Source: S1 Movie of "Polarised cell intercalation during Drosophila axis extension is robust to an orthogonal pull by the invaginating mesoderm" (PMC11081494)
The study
The authors film live Drosophila embryos during germband extension (GBE), when the ectoderm converges and lengthens along the head-to-tail axis. They compare wild type with twist mutants, which lack mesoderm invagination, to ask whether that movement affects the ectoderm. Cells are segmented and tracked to measure shape, area, orientation and neighbour exchange.

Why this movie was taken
It is the wild-type example (embryo wt201118) of the tracking. Grey is Gap43Cherry, a cell membrane marker, from spinning-disc confocal stacks, extracted along the curved embryo surface at the level of the apical adherens junctions (before GBE, planes up to 4 µm deeper could be used). Magenta lines are tracked cell contours; white marks are cell centroids. Tracking was manually corrected; poorly tracked cells and incomplete edge cells were removed. Mesoderm and mesectoderm cells have not yet been excluded. Single panel, central ventral/ventrolateral region; one frame every 30 s, -15 to +30 min, with 0 the start of GBE; about 20.5 °C. Anterior is left in the paper's figures, not stated for this movie. Scale not given.

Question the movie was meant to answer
Can cells be outlined and followed throughout this period, and how do their shapes, positions and arrangement change, if at all?

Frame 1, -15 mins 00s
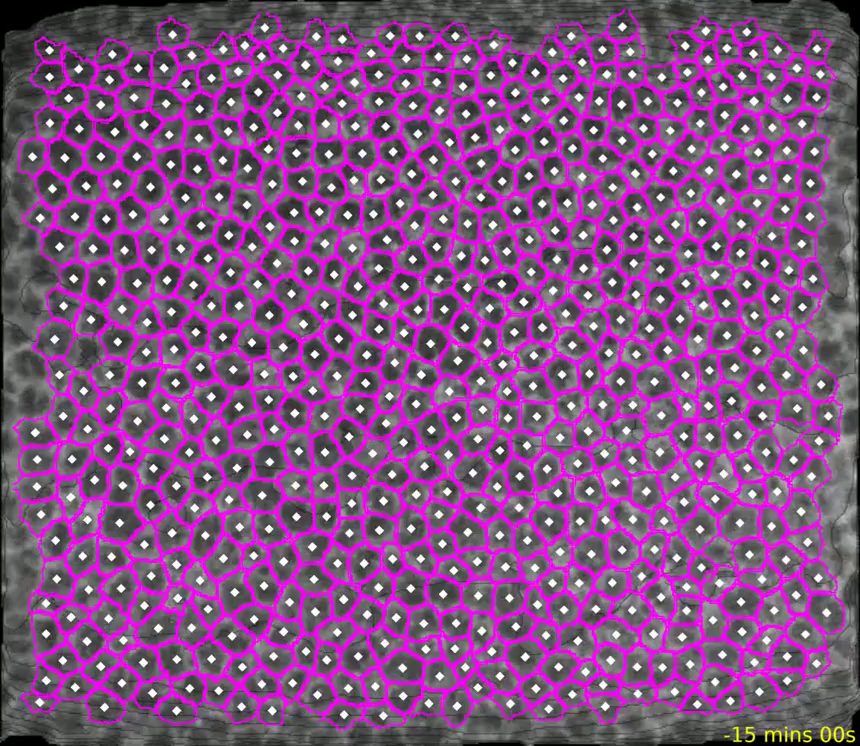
The ventral face of the embryo is still a continuous single-layered epithelium, at about the end of cellularisation, when membranes have grown down between the nuclei of the syncytium. The sheet contains future mesoderm along the ventral midline, a narrow row of mesectoderm on each side, and ectoderm more laterally. From other work, Twist and Snail make mesoderm cells recruit apical myosin II, constrict and fold inward, which pulls on the neighbouring ectoderm. The ectoderm then extends as planar-polarised myosin shortens junctions between anterior and posterior neighbours, driving neighbour exchange, while the invaginating posterior midgut pulls from behind. Comparison with twist mutants asks how much the mesoderm's pull matters to the ectoderm; this embryo is the wild-type reference.

Fifteen minutes before extension, neither movement is evident. Gap43Cherry marks the membranes, and the contours traced from it show closely packed polygons, mostly compact and without a consistent long axis. Cell areas vary modestly, but no midline band of constricted cells, furrow or stretched flanking cells stands out, so the three tissues cannot yet be told apart by shape. The few untracked patches are probably segmentation gaps rather than holes in the epithelium. This is the near-isotropic starting state for measuring later deformation.

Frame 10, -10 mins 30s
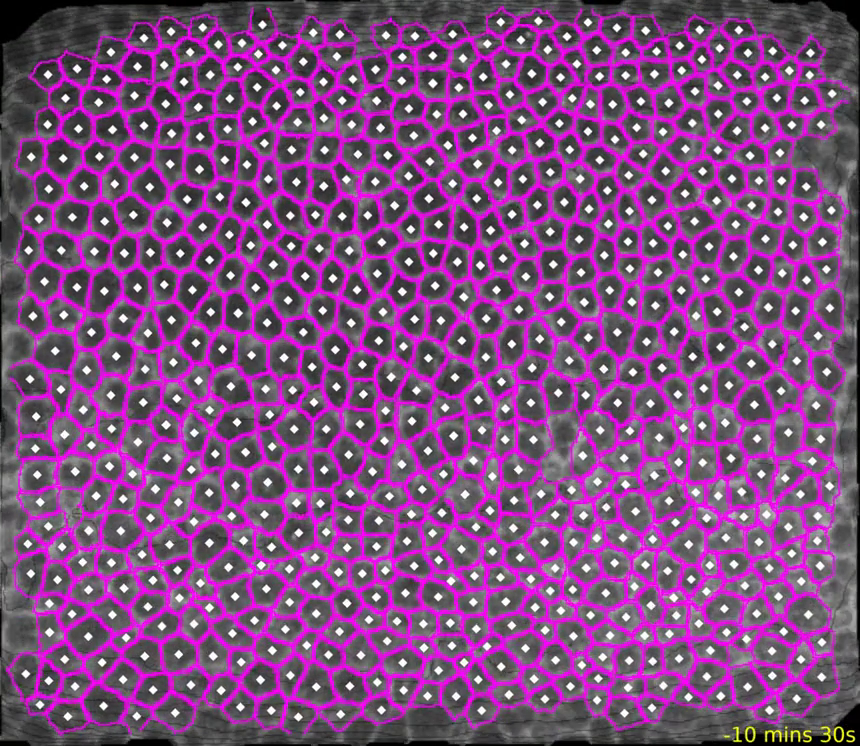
The probable mesoderm is beginning to lose its uniformity and to draw its neighbours in, while the sheet further away stays almost still. In a broad band running head to tail, off-centre in the field, small cell outlines with brighter Gap43Cherry signal increasingly sit beside large, rounded neighbours. The mixture is clearest toward one end of the band. Cells beside it on the wider side have moved about half a cell diameter toward it, whereas lateral cells keep even, compact outlines and nearly the same positions.

This patchiness fits the early phase of ventral furrow formation. In other work, mesoderm apices constrict through pulses of apical myosin (PMC7054018), and unconstricted neighbours can be stretched. Myosin is not shown here, but the same embryo's myosin channel has apical speckles along this band by about -11 min. The band was already slightly uneven at the start, and a sampling surface lying closer to the apical membrane could add brightness and alter apparent areas.

No furrow has formed. Cells just outside the band are slightly longer toward it than at the start; these are probably still lateral mesoderm, and ectoderm further out has hardly changed shape, so the pull on it is still weak.

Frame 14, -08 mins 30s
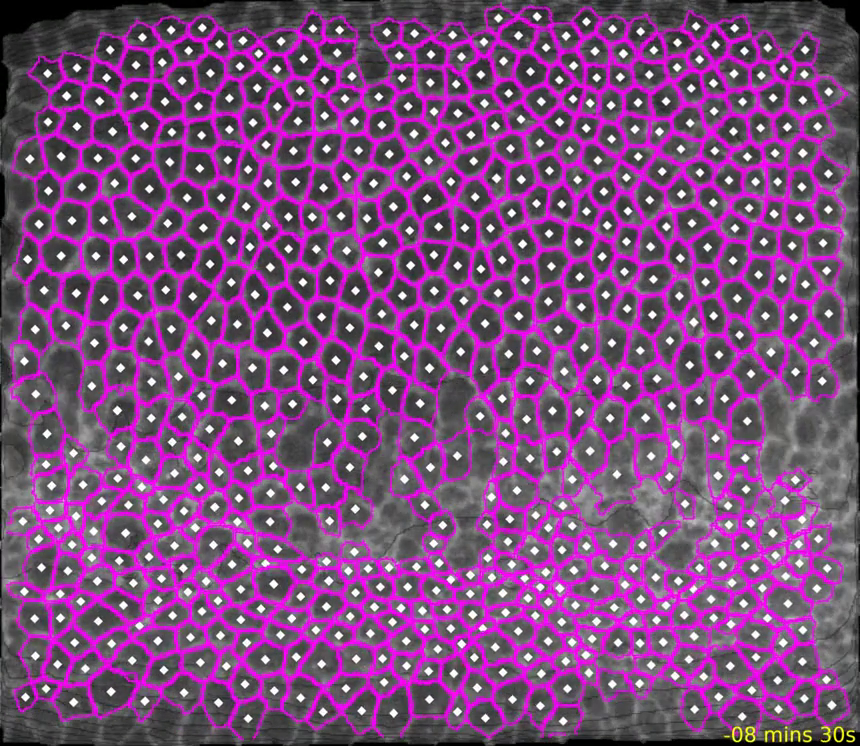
The mesoderm has moved from scattered to collective constriction, and its edge is now being pulled out of shape. Across the probable mesoderm, many apices have shrunk and crowded together, several staying longer head to tail than across the embryo. In other work this shape arises because apical actomyosin tension is greatest along the embryo's axis, so the cells narrow mainly across it.

Along the band's wider-side margin, cells stretch toward the midline. A few long, wide cells appear first, then others along the margin within about a minute; they are probably lateral mesoderm, less contractile and yielding to their constricting neighbours. Many drop out of tracking where membranes become hazy, probably because the bending apical surface leaves the sampled layer, so these gaps are not holes.

The adjacent sheet shifts slightly toward the band, less with distance, while far ectoderm stays compact and keeps its neighbours. The pull has therefore only begun to reach ectoderm, and no closed furrow is visible.

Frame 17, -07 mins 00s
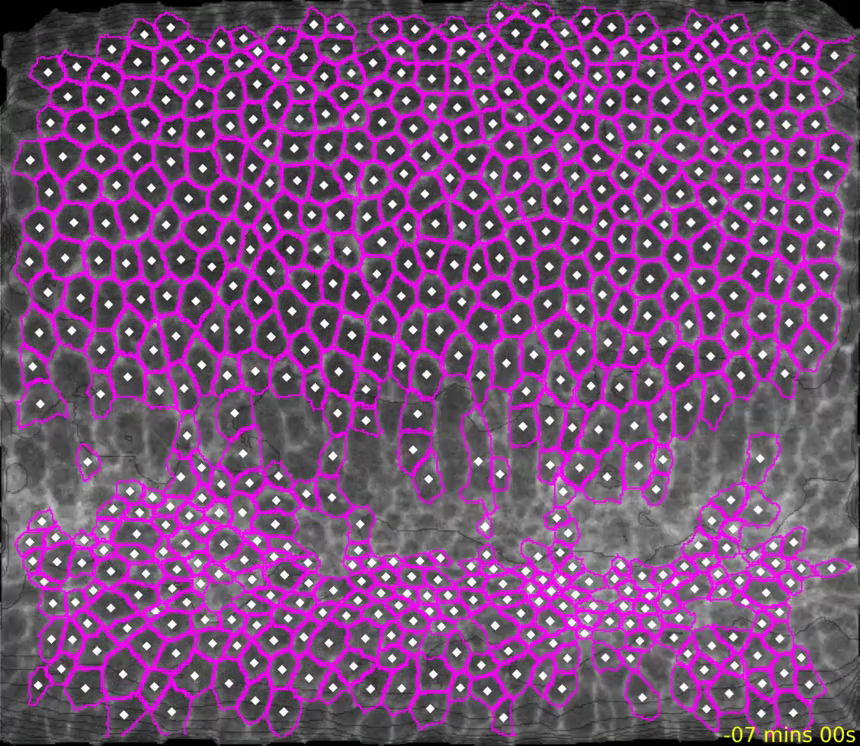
Constriction of the mesoderm is intensifying, and the tissue beside it is paying out length toward the midline. Apices within the band shrink further into tight clusters, some longer head to tail than across, while a few larger ones remain among them. Along the wider-side margin, the stretched cells now form a nearly continuous row of long, parallel outlines. This spread along the axis suggests that the contractile band pulls as one mechanically linked sheet. Some cells on the opposite margin also begin to lengthen toward the band, the first hint of a pull from both sides.

The adjoining rows move about a third of a cell diameter toward the midline and some cells lengthen slightly, whereas the most lateral ectoderm barely moves. Strain therefore fades with distance, probably because the compliant marginal cells absorb much of it. Neighbours in the well-tracked sheet largely stay together, so shape change, not intercalation, dominates. Untracked tissue widens where membranes blur, consistent with apical bending, but no closed furrow is visible.

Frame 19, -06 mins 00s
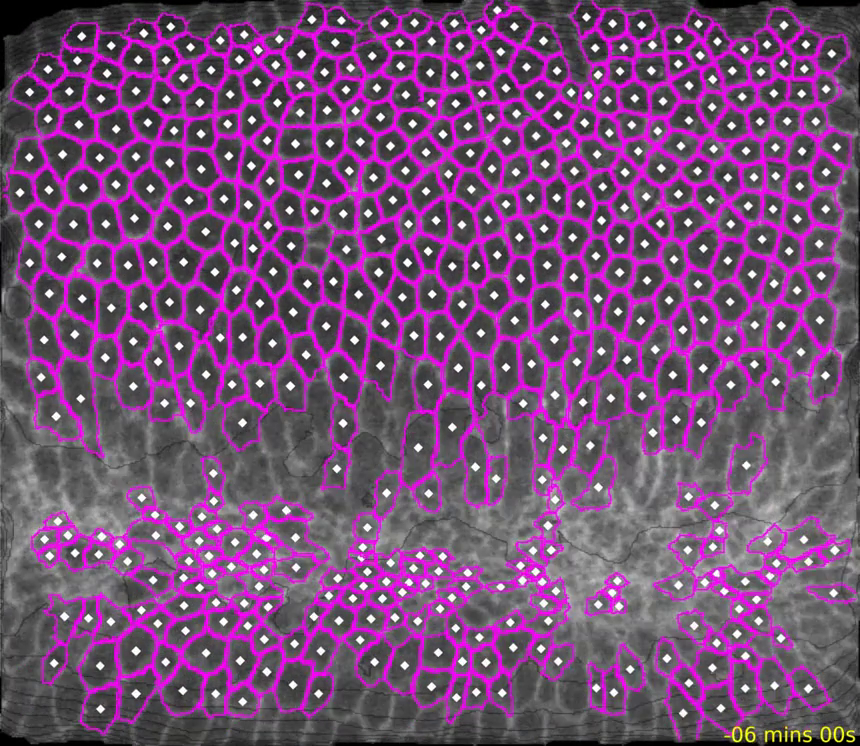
The contracting mesoderm is now drawing in tissue from both flanks, so the hint of a pull from the second side has become clear. Cells on the narrower side shift toward the band steadily, by roughly three-quarters of a cell diameter in one minute. On the wider side, the stretched marginal cells and the rows next to them advance less, about a third to half a diameter, and the far ectoderm hardly follows. The difference may reflect unequal marginal stretching, or the curved surface and off-centre view.

The wider-side sheet responds mainly by shape: the rows nearest the margin are now more clearly elongated toward the midline while mostly keeping their neighbours. This is what passive stretching would produce, well before extension begins.

Inside the band, apices remain small and crowded, and tracking fails in new patches where membranes blur. Probably these apices are bending below the sampled layer as the furrow starts to indent, but no closed furrow is visible.

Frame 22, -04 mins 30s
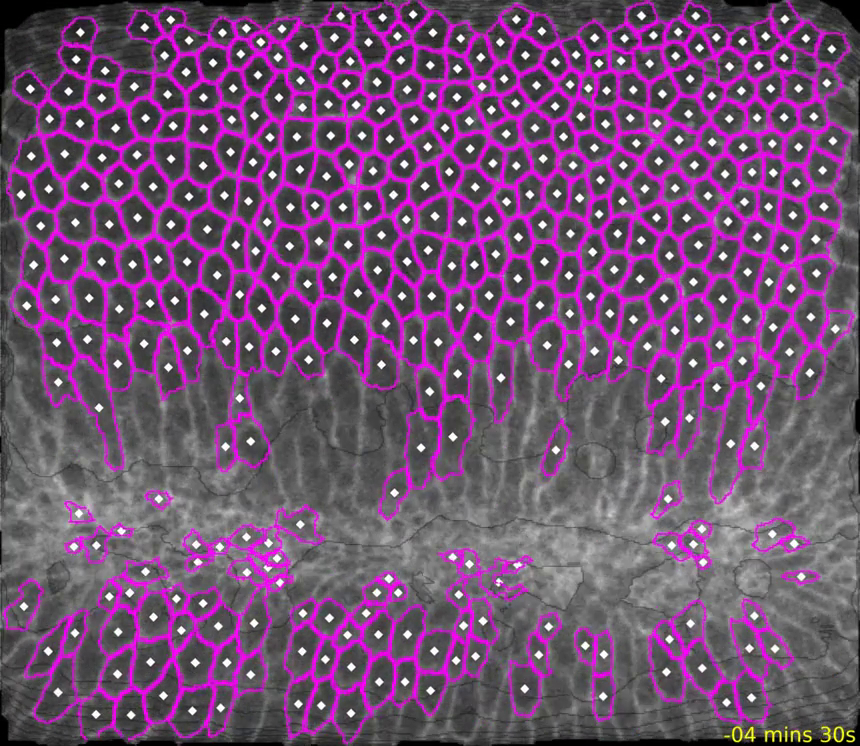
The mesoderm is passing from flat apical constriction toward folding, and its tracked surface is breaking up. Most of the clustered small apices traced in the band drop out over these 90 seconds, leaving scattered groups among crowded, blurred membranes. The likeliest reason is that their apices are tilting and sinking below the sampled layer; in other work, constriction and cell lengthening bend the sheet inward at this stage. Very small outlines are also harder to segment, so the loss of tracks alone does not prove inward movement, and no closed furrow is visible.

The two flanks still respond differently. Cells on the narrower side advance roughly another cell diameter toward the band, several lengthening obliquely or across the axis. On the wider side, the marginal cells become slimmer and form long parallel strips, while the adjoining rows advance only about a quarter diameter and the lateral ectoderm stays nearly still and compact. The stretched margin therefore still seems to absorb much of the pull. A slight roll of the embryo could add to the asymmetry.

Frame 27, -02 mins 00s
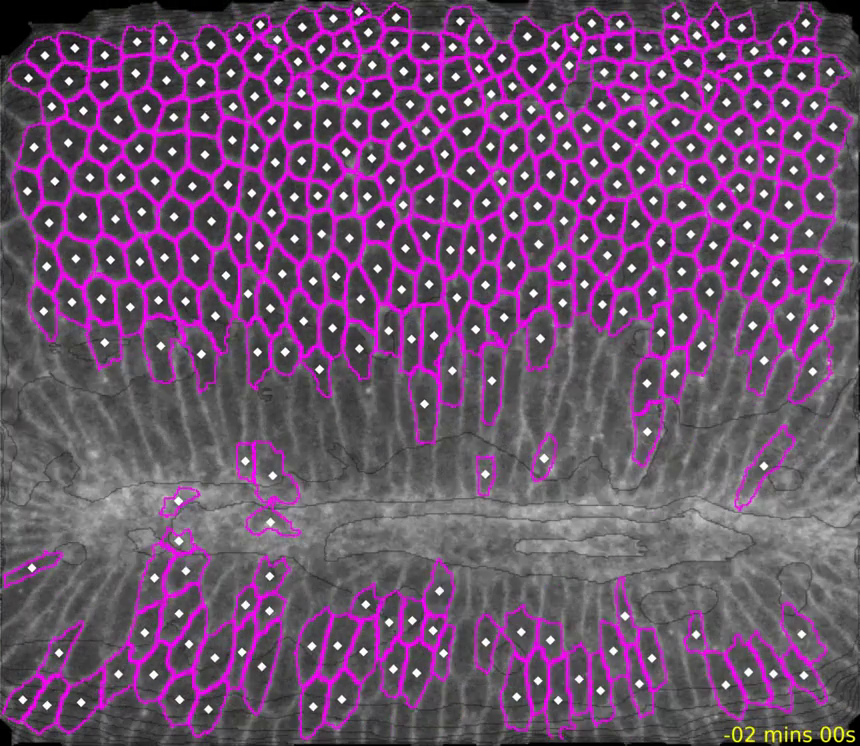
The mesoderm is now probably folding inward as a coherent furrow. Its bright, crowded apices condense from a diffuse band into a straighter, roughly one-third narrower strip along the midline, and nearly all remaining tracks there are lost. This fits apices sinking below the sampled layer while both flanks close over them, though depth is not shown directly and the lips have not visibly met. The same embryo's myosin channel shows a matching narrowing of the apical myosin band.

Both flanks are drawn into long parallel strips. Narrower-side cells, still probably mesoderm or mesectoderm, advance over a cell diameter and lengthen markedly, and new outlines enter from the far edge. On the wider side, the marginal strips slim further. The ectoderm beyond is carried about half a cell diameter away from the furrow in the view, but the midline drifts the same way by about a whole diameter, so the two still approach each other. Much of the left-right difference is therefore probably a roll. This ectoderm largely keeps its neighbours and is becoming more stretched toward the midline, most in the rows nearest the mesoderm.

Near both ends of the view, the strips slant toward the middle of the band. This could reflect pulling along the axis as well as across it, or distortion from unrolling the curved surface.

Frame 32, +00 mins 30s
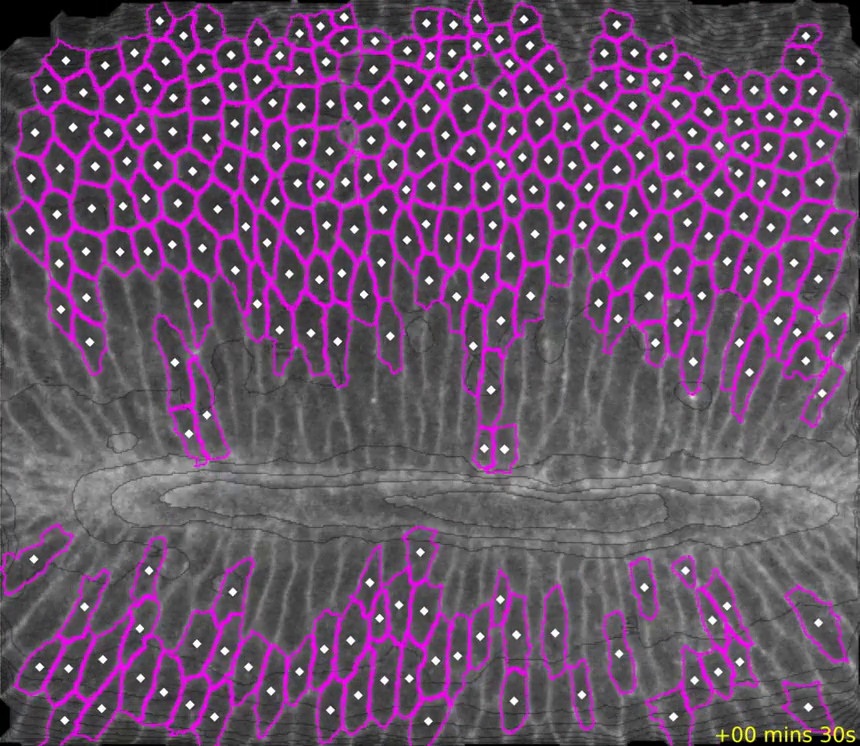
The mesoderm is probably folding deeper along more of its length, while the flanking epithelium is drawn up to a sharper edge. The bright midline strip becomes straighter and more continuous, and its last tracked cell is lost. Nested seam lines between sampled depths spread along the strip toward both ends; they resemble depth contours and so support indentation, though indirectly. The strip narrows little, and its lips have not visibly met.

Narrower-side cells still advance more than a cell diameter, but the midline drifts about a diameter the same way, so about half of that is probably roll. Wider-side lateral ectoderm is carried along too, but less than the midline, so its distance to the furrow shrinks as well and both sides truly approach.

Marginal cells on both flanks remain long across the axis, and the ectoderm on the wider side is stretching faster: the tissue lengthens by about 6% toward the midline in 2.5 min, and its nearest rows are now almost twice as long across the axis as along it. Although the clock has passed zero, the visible ectoderm has not lengthened head to tail and shows no coordinated neighbour exchange. Its shape is still set by transverse stretch, as a pull from the mesoderm would produce.

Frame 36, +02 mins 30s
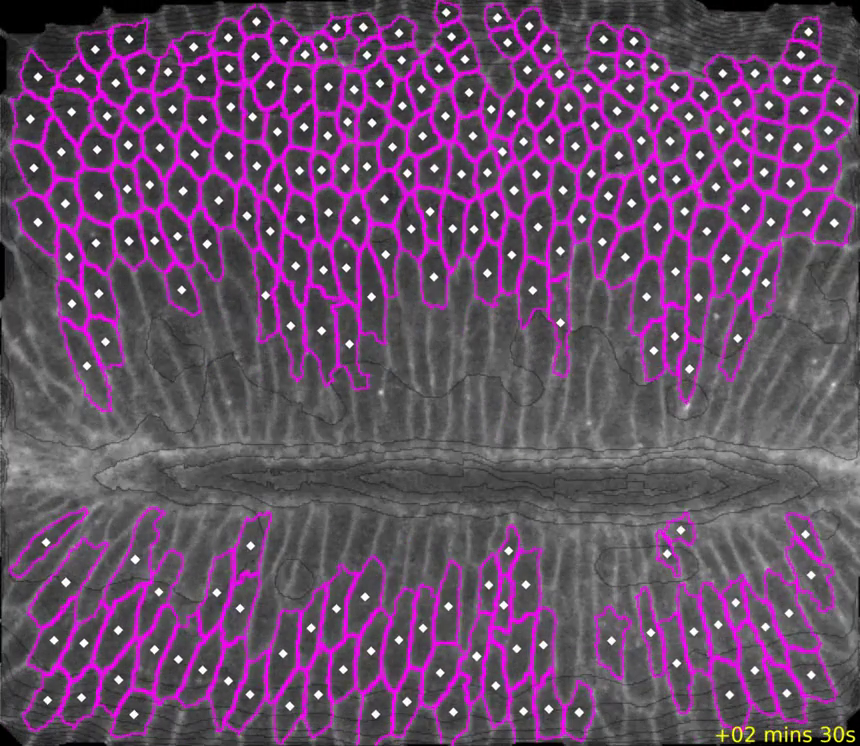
The mesoderm is now probably folding deep enough for its flanks to begin turning over the furrow edge. The nested depth seams multiply and lengthen along the midline, while the membrane signal inside them dims steadily and brightness persists along both borders and the ends. This strengthens the case for indentation, because the sampled surface seems to be following the tissue inward. The last tracked marginal cells beside the wider-side lip are lost one after another, perhaps as they tilt into the fold, although the lips remain apart.

On the narrower side, cells move about a cell diameter toward the furrow; the midline drifts the same way by less, so roughly half of this is true approach. On the wider side, cells near the margin hold position or edge toward the midline while lateral ectoderm is carried the other way with the drifting embryo, by less than the midline itself. The rows between are stretched further, and those nearest the mesoderm are now about twice as long across the axis as along it.

Ectodermal neighbours still largely stay together, and the visible ectoderm has not lengthened along the axis. Early intercalation could be hidden beneath the mesoderm's pull.

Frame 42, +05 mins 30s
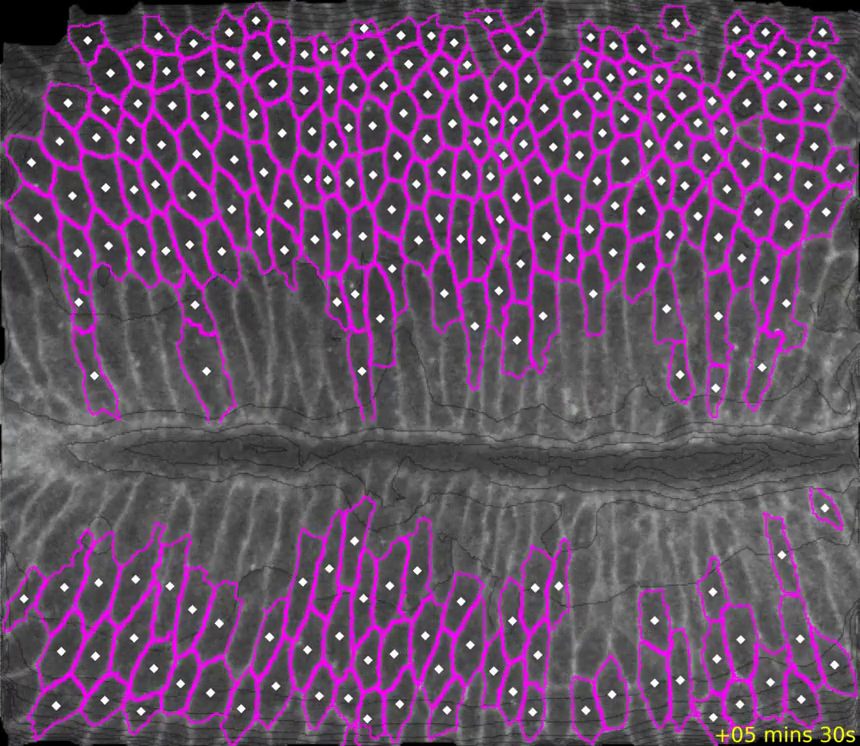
The mesoderm is still probably going in, and both flanks appear to be feeding over the lips of the fold. The furrow's sampled trough lengthens toward both ends and its lips come modestly closer, most noticeably along its middle, but they do not meet in the sampled layer. The same embryo's myosin channel supports this: by about +6 min the broad apical band has drawn into a thin double line along the middle, while it is still wide at both ends, so folding runs ahead there.

On the wider side, a long marginal cell stays almost in place while the lip travels up to its ventral end, so the untracked strip that lay between them has probably rolled inward. The ectodermal rows behind also edge toward the midline and become still more stretched, the nearest ones now over twice as long across the axis as along it. Narrower-side cells advance more than a cell diameter, outpacing the midline drift, so both sides approach the furrow. The first ectoderm of that side is now coming into view behind its mesoderm.

Lateral ectoderm stays more compact, and five minutes into the extension clock axial lengthening is negligible and no coordinated neighbour exchange has emerged.

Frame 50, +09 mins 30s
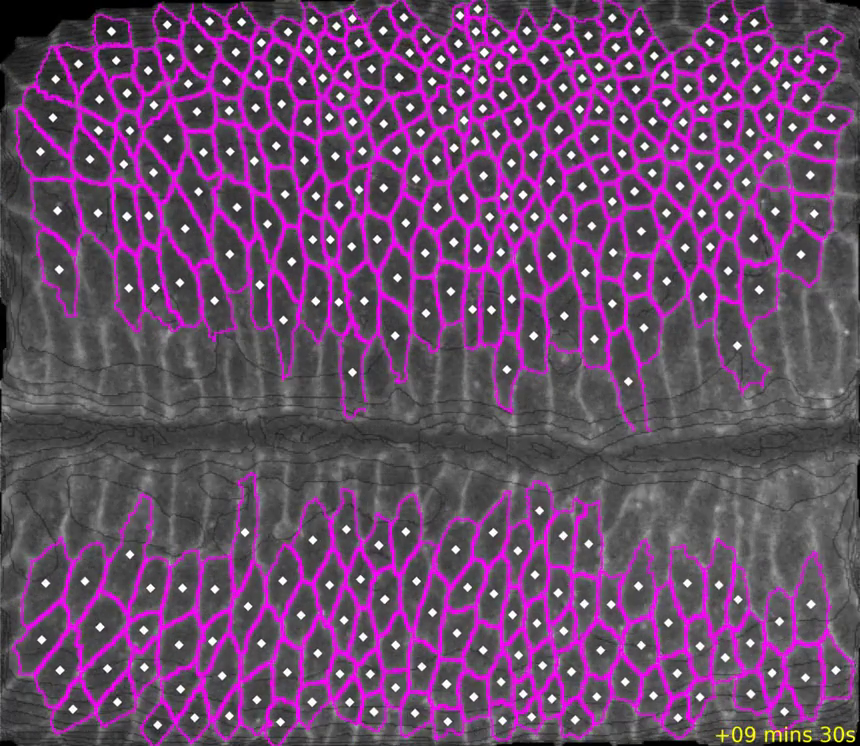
The mesoderm's fold is closing, and both ectodermal flanks rush toward the midline. The trough now spans the view: the bright fan of membranes converging at one end disappears as the furrow runs through it. The lips draw closer, almost pinching together in one place. In the sampled layer they have not sealed, but the same embryo's myosin channel shows the surface slit already shut along its middle between about +8 and +10 min, with apical mesoderm myosin gone there and narrow slits left at both ends. The dim trough is therefore probably now a groove between touching lips in the middle.

Most of the wider-side sheet advances by two or more cell diameters, less toward the fan end, while the midline drifts slightly the opposite way, so this is true approach rather than roll. Most long marginal cells disappear near the lip, probably as they turn inward, and small lateral cells enter behind. Narrower-side cells advance even further.

Ectodermal stretch across the axis peaks at about +7.5 min, when the rows nearest the mesoderm are about 2.5 times as long across as along, and then starts to ease; small arriving cells add to that impression. Axial lengthening has just begun, about 5% on the wider side, and the first couple of neighbour exchanges appear among its small cells.

